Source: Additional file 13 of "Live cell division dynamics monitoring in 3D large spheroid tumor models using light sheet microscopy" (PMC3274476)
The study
The authors built a selective-plane illumination (light-sheet) microscope and sample holders to film cells in large, living multicellular tumour spheroids, here grown from HCT116 human colon carcinoma cells.

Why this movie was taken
It applies the method to an anti-cancer drug. The spheroid was put in 100 nM paclitaxel, a microtubule-stabilising drug, for a few hours before filming and kept in it during filming. Only a subpopulation of cells expresses histone H2B-HcRed, which labels nuclei and chromosomes, so unlabelled cells are not seen. This is a single-panel 3D surface reconstruction (IMARIS) of a region of the stack, not raw fluorescence: blue surfaces are interphase nuclei, red surfaces are condensed mitotic chromosomes. Stacks of 200 slices, 1 µm apart, were taken every 3 min. The top-left label gives minutes (6 to 96 in the usable frames); the lower-left clock appears to count time points, not real time. Scale bar 20 µm. Thin lines are the edges of the reconstruction box.

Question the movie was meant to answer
How do the condensed chromosomes of mitotic cells in a spheroid behave over time in the presence of paclitaxel?

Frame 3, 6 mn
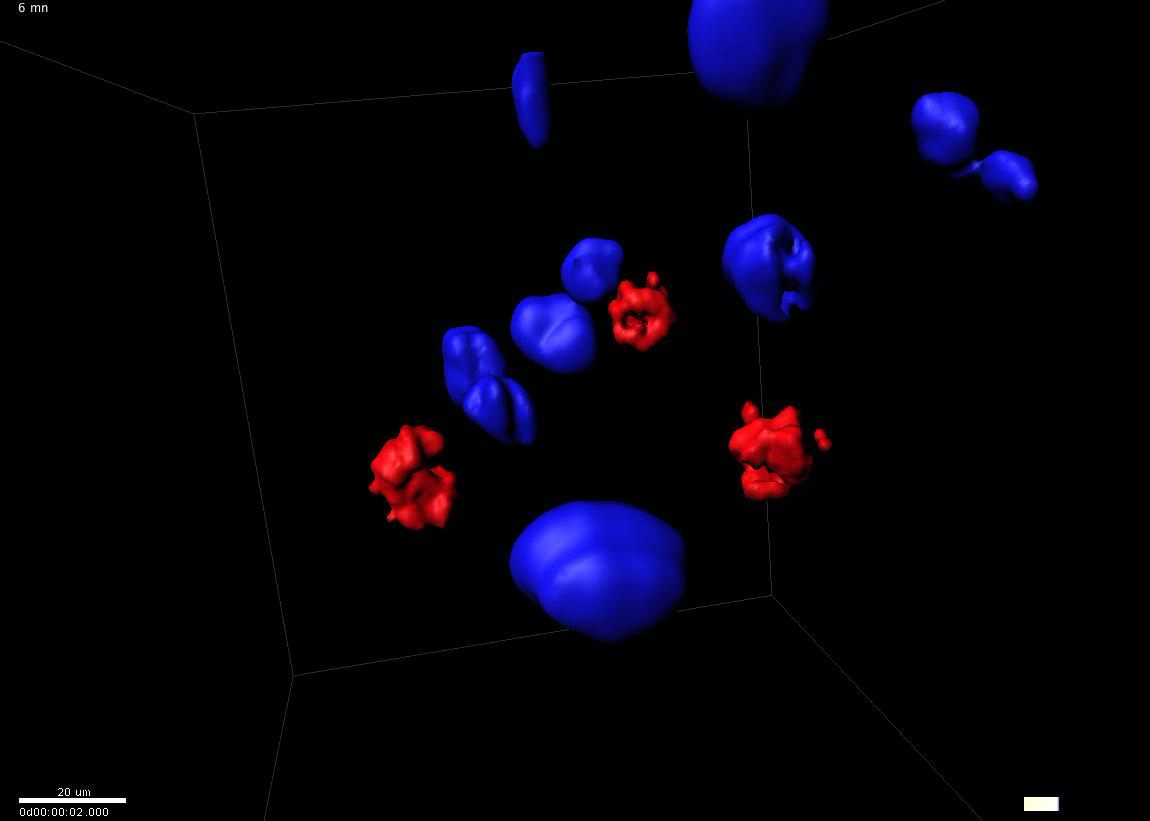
These are HCT116 colon carcinoma cells packed in a living spheroid, and we see only the chromatin of those expressing H2B-HcRed; unlabelled neighbours, cell bodies and spindles are invisible. In an unperturbed mitosis, dynamic microtubules capture kinetochores and pull chromosomes into a plate, and the spindle assembly checkpoint delays anaphase until all are attached; HCT116 cells in culture take about 23 min from rounding to anaphase (PMC2719800). Paclitaxel damps microtubule growth and shrinkage, so attachments lack normal tension and turnover, and the checkpoint stays on. The experiment asks whether chromosomes can still align and separate.

At 6 min, three labelled cells are in mitosis among smooth interphase nuclei. Two were already condensed at 0 min. The third was still a smooth oval nucleus at 0 and 3 min and now holds condensed lobes in an open crescent, so it has only just entered mitosis, with drug already present; the view jumps between 3 and 6 min, so the real gap may be longer. The cell beside a pair of interphase nuclei forms a ring around a hollow, and the far-side cell is an irregular mass with two small pieces apart, probably unaligned chromosomes. Rings and crescents are normal early in prometaphase and also form in taxol-treated HeLa cells (PMC5832872), so only persistence can show arrest.

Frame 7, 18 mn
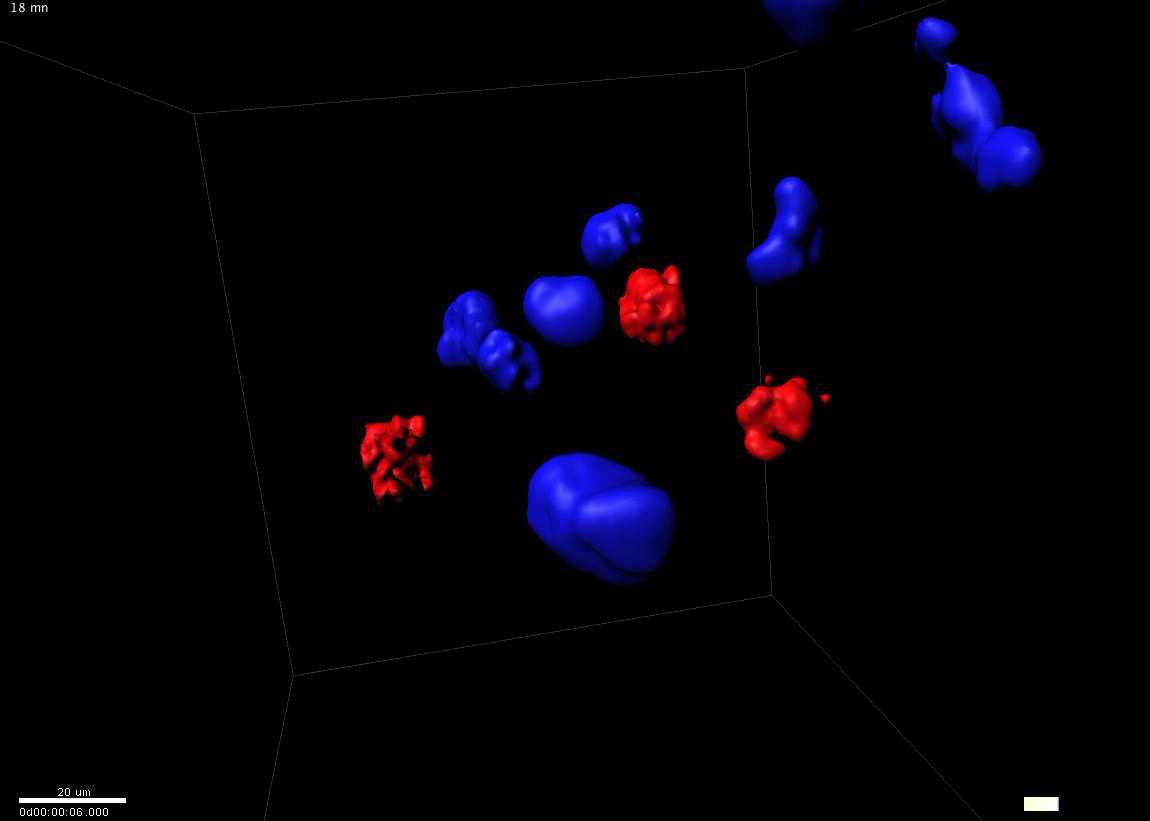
All three mitotic cells stay condensed through these 12 minutes without a plate or two separating sets. That is too short to prove arrest, especially for the third cell, which has only just entered mitosis.

The third cell shows the clearest movement: its open crescent closes into a compact block, its long axis shortening by about a tenth. In other cells dynein draws early prometaphase chromosomes in this way, even in taxol (PMC5832872), so this step is probably still working. Its gappy surface at 18 min is not matched in the companion projection of the same stacks, so it is a threshold effect, not scattering. The ring cell's hollow closes on the surface, but the projection still shows chromosomes around a gap at 15 min, so the ring has probably turned or filled only in part. The far-side cell opens a notch from 12 min, with two small pieces beside it.

The interphase nucleus flanking the ring and far-side cells changes abruptly. A smooth oval until 15 min, its chromatin is a brighter, irregular, curved clump by 18 min. Mitotic condensation or the shrinkage of a dying nucleus could do this; the movie does not distinguish them.

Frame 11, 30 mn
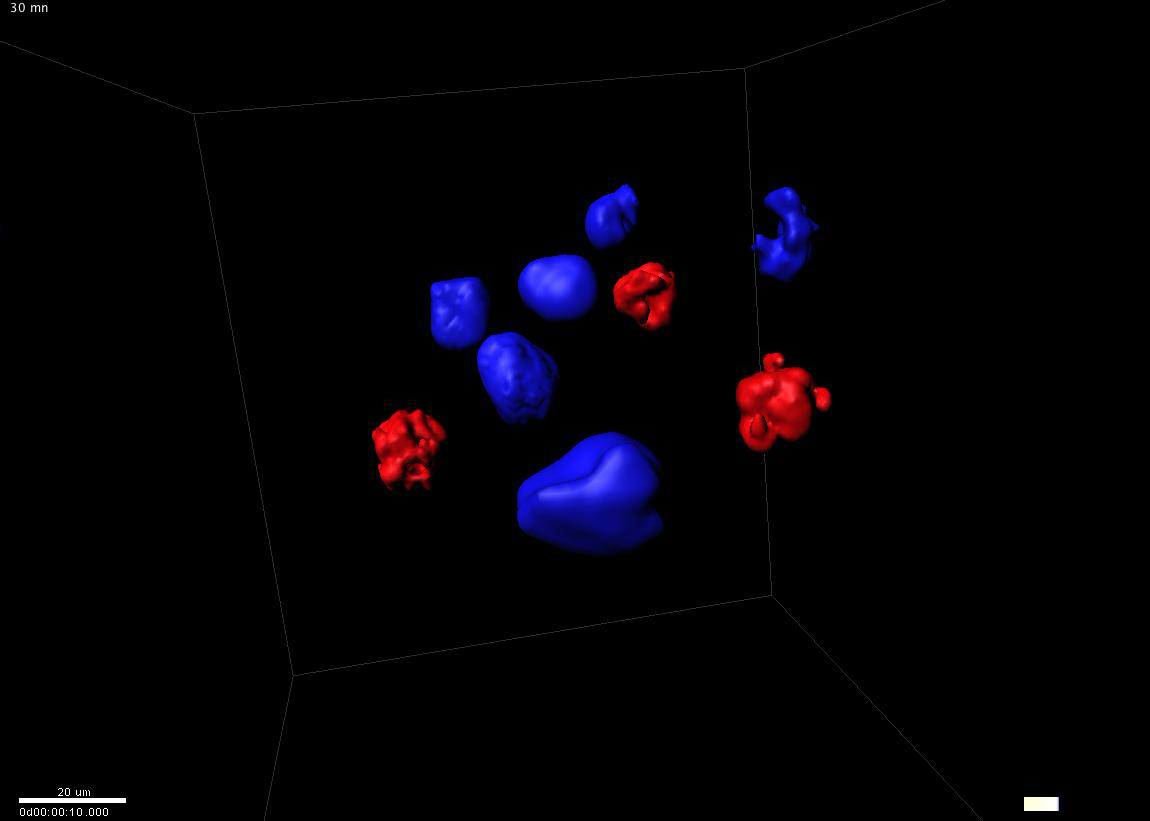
All three labelled mitotic cells are still before anaphase after 24 minutes of viewing, each with one main mass of condensed chromatin. In other cells, unattached kinetochores make the checkpoint complex that blocks APC/C-Cdc20, so cyclin B keeps chromosomes condensed and securin keeps sisters joined. That probably applies here, though 24 minutes is only about the mean for an undrugged HCT116 mitosis (23 ± 6 min; PMC2719800). For comparison, a prometaphase cell in the authors' untreated spheroid separates its chromosomes within about 21 min.

The far-side cell's surface fills its notch and rounds up, but the companion projection still shows a lobed mass with small bodies at two sites throughout, one intermittently lost from the surface. They are probably chromosomes stranded near spindle poles or extra asters, because stabilised microtubules cannot correct their attachments.

The cell beside the interphase pair again shows its central gap, and the projection keeps a ring of chromatin from 21 to 30 min, so the ring is a lasting arrangement. The third cell is now a compact block with no plate. The flanking nucleus stays clumped and grows dimmer and more irregular; it neither forms a clear mitotic figure nor recovers its oval shape.

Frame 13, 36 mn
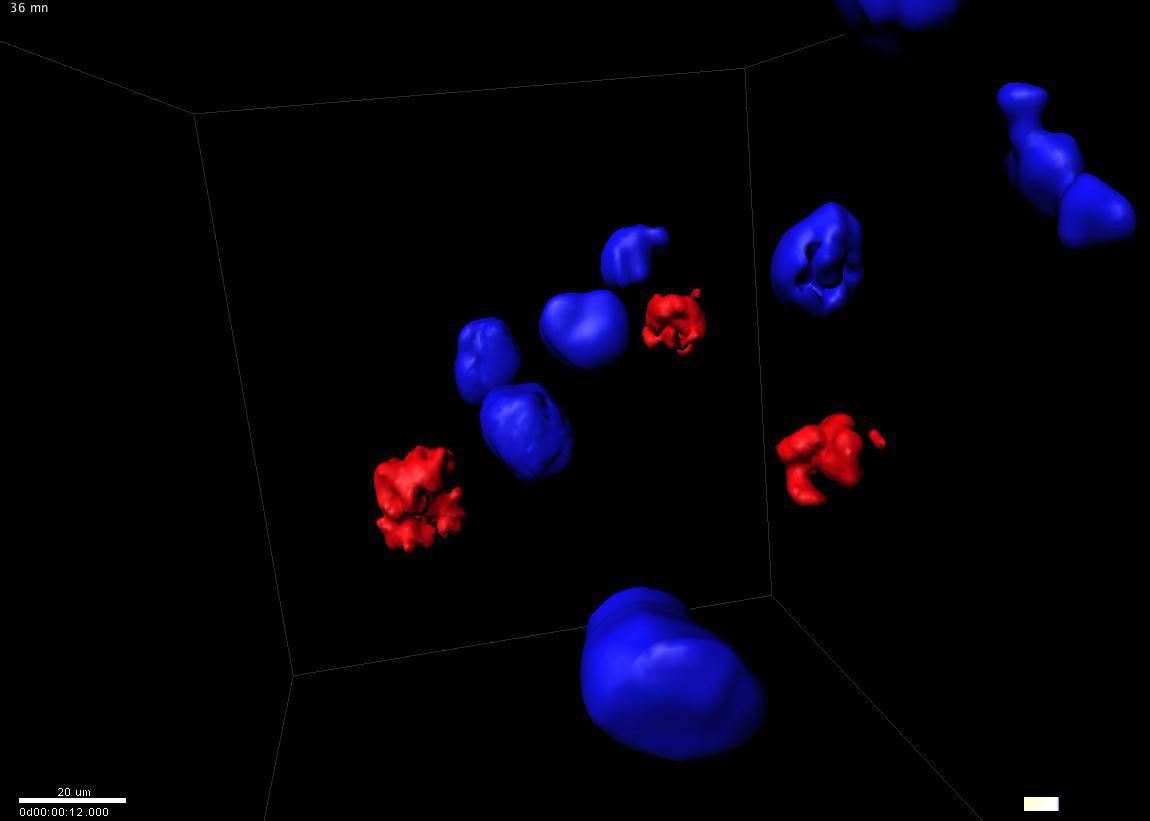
The three mitotic cells remain before anaphase up to 33 min, but the 36 min time point tells us nothing new. The chromatin of all three, and the neighbouring interphase nuclei, match the 15 min time point in detail apart from a shift of the whole group; even the flanking nucleus that had clumped by 18 min is a smooth oval again. Chromatin in several cells would not return to exact earlier shapes together, so this is almost certainly the 15 min stack shown again. The third cell's open lobes, the far-side cell's notch with a detached piece, and the group's shift should therefore not be read as movement.

The last new view, 33 min, shows continued hold. The third cell is a compact block with small hollows, the ring cell keeps its chromosomes around a gap, and the far-side cell keeps its lobed mass with pieces at two sites. None has a flat plate or two sets. That is 27 minutes of viewing, still within the normal HCT116 spread, so it fits a checkpoint delay without yet proving one.

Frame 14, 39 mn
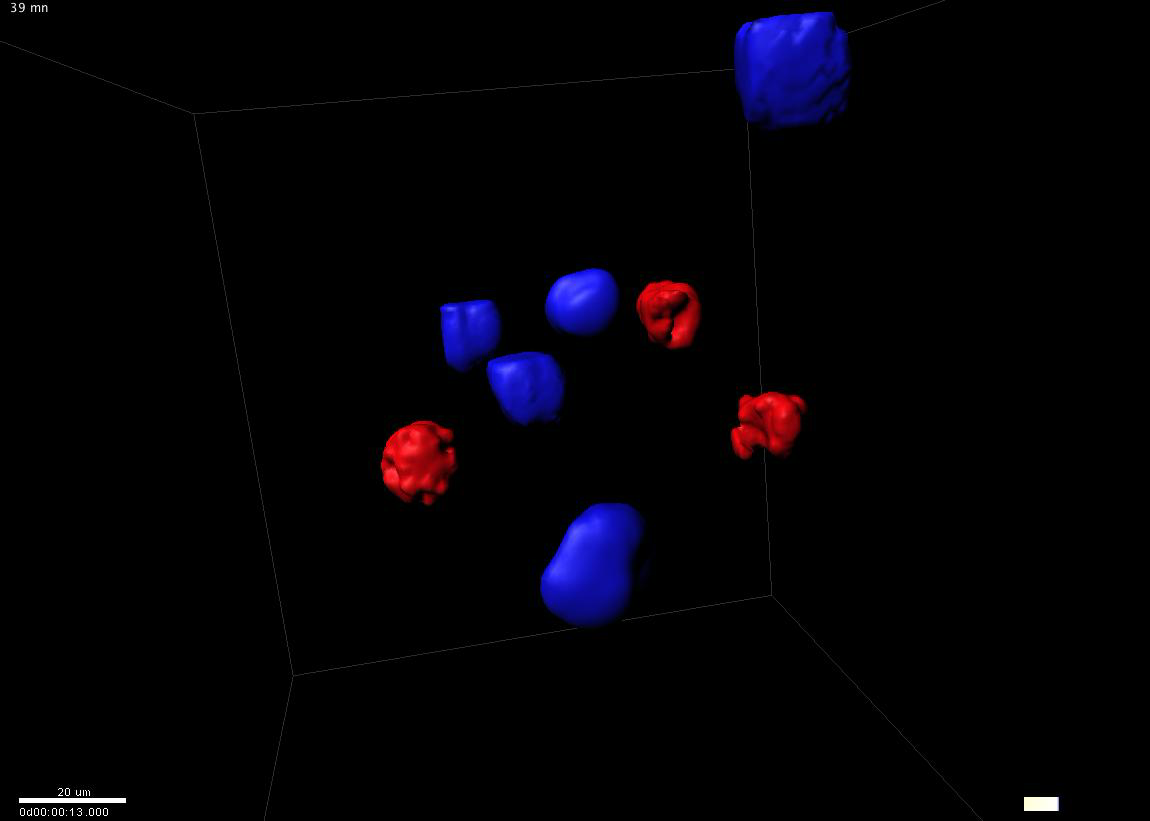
The three mitotic cells remain held before anaphase at 39 minutes, and compared with the last new view, at 33 min, they change little. The third cell has tightened from a block into a rounded, knobbly ball, its long axis slightly shorter. Its chromosomes gather without forming a plate, probably because stabilised microtubules hold them without turning attachments over to correct them.

The cell beside the interphase pair shows an incomplete ring around a slit-like hollow, and the companion projection keeps the ring it showed at 33 min. A closed ring lasting this long is unlike the passing rosette of a normal prometaphase; chromosomes arranged around a single aster could produce it, but poles are unlabelled. The far-side cell keeps a notched mass. Its separate pieces are no longer distinct on the surface, yet faint bodies remain in the projection, so they have dropped below the surface threshold and have not rejoined the mass.

Several interphase nuclei look smaller or flat-sided, some probably cut by the volume edge, so these changes do not report growth or shrinkage. The clumped flanking nucleus has no surface here, but the projection still shows it.

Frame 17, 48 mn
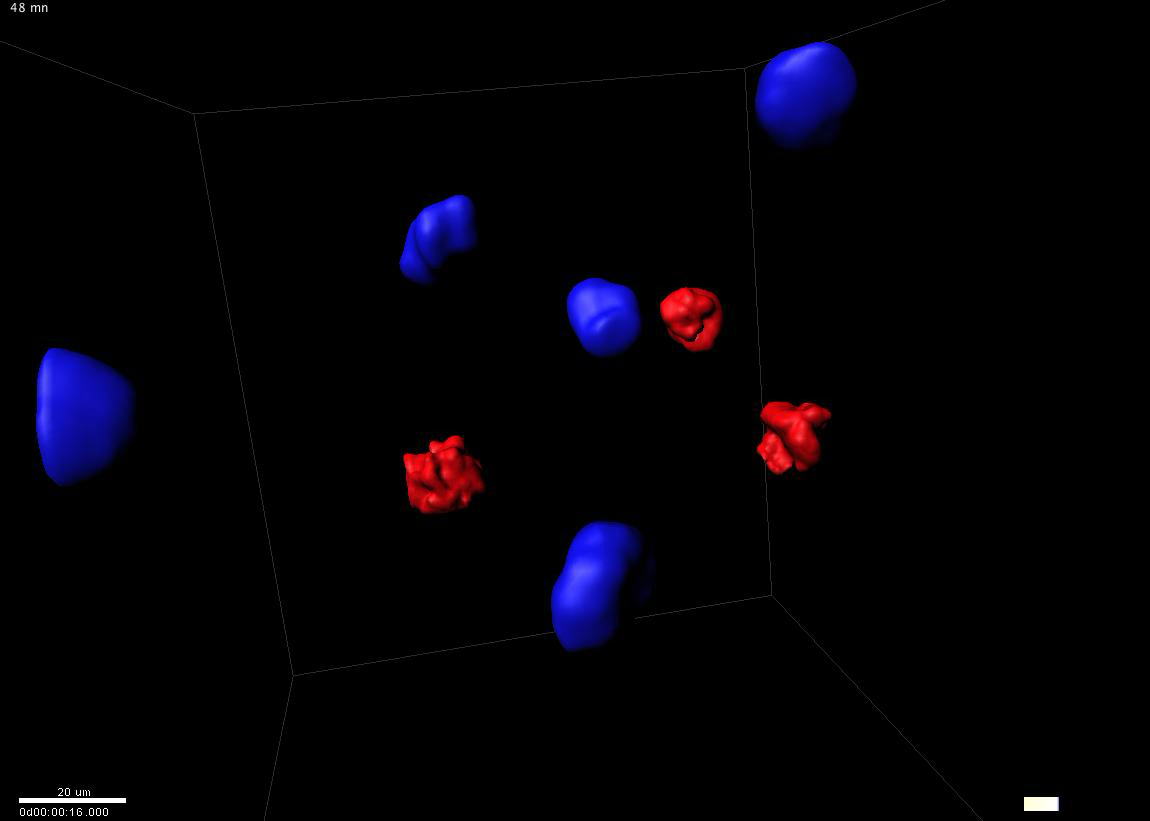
All three mitotic cells remain blocked before anaphase after 42 minutes of viewing, with condensed chromatin and no separating sets. For the third cell, which entered mitosis at the start of the recording, this is now about three standard deviations beyond the HCT116 mean (23 ± 6 min; PMC2719800), so checkpoint arrest is already likely.

The far-side cell's chromatin changes from a notched mass into a slanted bar with diverging, partly crossing lobes by 42 min and stays branched through 48 minutes. In other paclitaxel-treated cells, chromosomes caught between several spindle poles form branched plates; that may be happening here, but the poles are unlabelled. The cell beside the interphase nucleus keeps its curved rim around a slit or hollow throughout these 9 minutes, and the companion projection shows a complete ring, so this arrangement is stable. The third cell's ball becomes rougher and more grooved without splitting, consistent with local chromosome movement without alignment.

Lobed interphase surfaces appear and vanish within minutes, but in the projection the bright nucleus next to the third cell stays in place throughout. Its disappearance is lost detection, not mitotic entry or death.

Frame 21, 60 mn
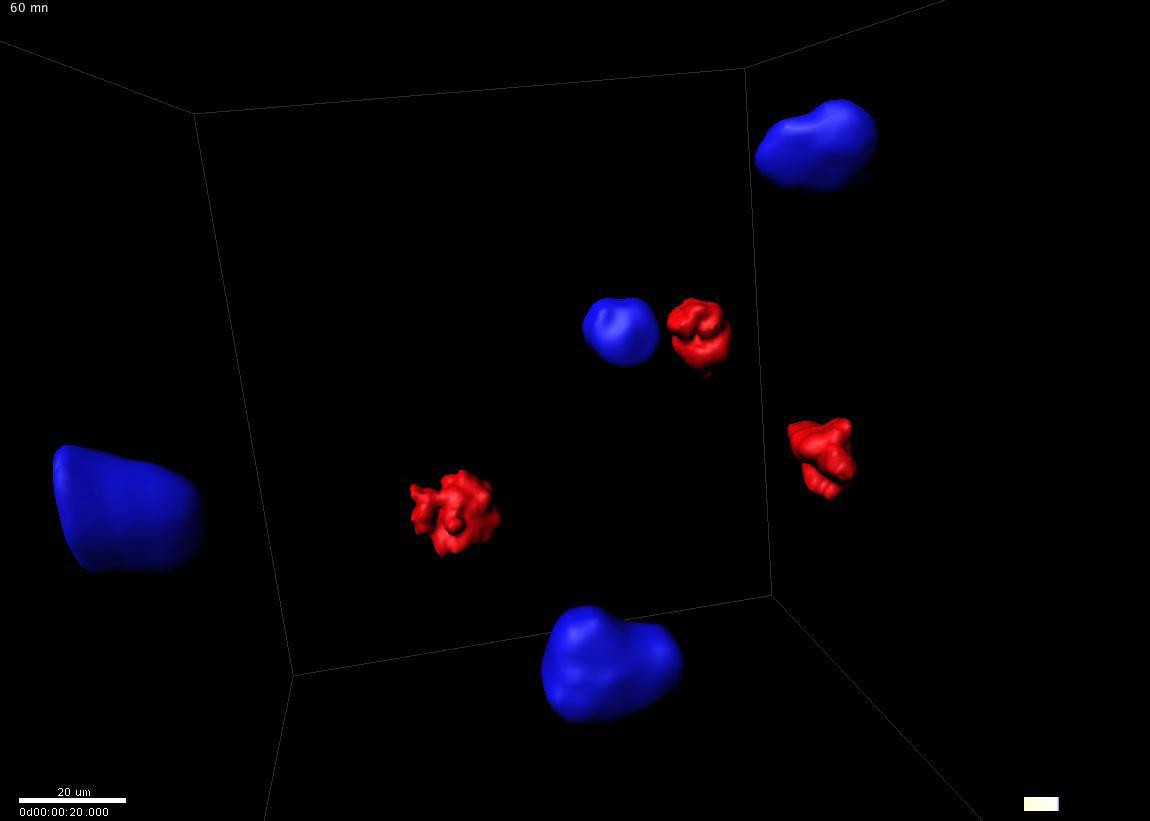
All three labelled mitotic cells still keep their chromosomes condensed and unseparated after 54 minutes of viewing, more than twice the normal HCT116 time from rounding to anaphase (23 ± 6 min; PMC2719800). With none forming a stable plate or entering anaphase, sustained checkpoint arrest is well supported.

The far-side cell keeps its diverging, three-armed chromatin throughout these 12 minutes. Such persistence suggests a maintained arrangement, probably chromosomes balanced between several poles whose stabilised microtubules neither merge nor release them. In the third cell, chromosomes open around a hollow from 54 minutes, and by 60 minutes a knobbly group bulges from one side but remains joined, so local movement continues without alignment.

The cell beside the interphase nucleus shrinks to a scrap on the surface at 54 minutes, yet in the companion projection its ring is complete at that moment, so this is a surface-detection dropout, not chromosome loss or death. Its curved cleft now divides two lobes that remain connected. In the projection the ring persists, with fainter chromatin spreading beyond it on both sides, so some chromosomes are leaving the ring outward and the two lobes are not sister sets.

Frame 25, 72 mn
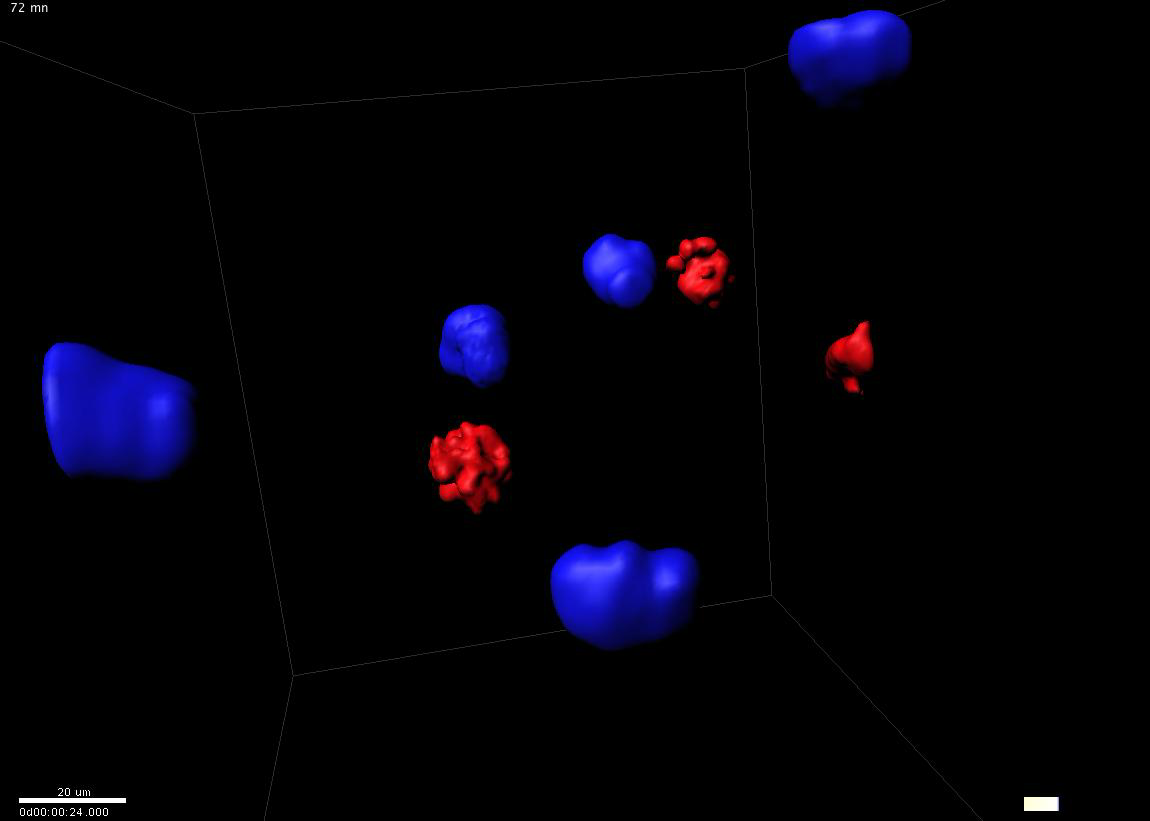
All three labelled mitotic cells have now stayed in mitosis for at least 66 minutes without a stable plate or anaphase, nearly three times the normal HCT116 duration (PMC2719800), so the arrest is sustained and the remaining chromosome movement is unproductive.

In the cell beside the interphase nucleus, one lobe opens into a ring around a small hollow by 63–66 minutes, the opposite of sister sets parting. By 72 minutes a beaded group has come away from the rim, and the companion projection shows a small body just outside the ring from about 63 minutes. These are probably chromosomes that stabilised microtubules have not gathered in, perhaps held by a separate aster. The third cell's side bulge is still visible at 63 minutes and then merges into a rounded, knobbly ball.

The 69 min time point repeats the 48 min stack with a shift, so the broader far-side chromatin and closed ring seen then are not a reversal. The far-side cell keeps its diverging arms to 66 minutes, but it is drifting across the edge of the imaged field, which cuts it at 72 minutes; this is not chromatin loss or death. The interphase nucleus that appears beside the third cell was present in the projection all along, not newly formed.

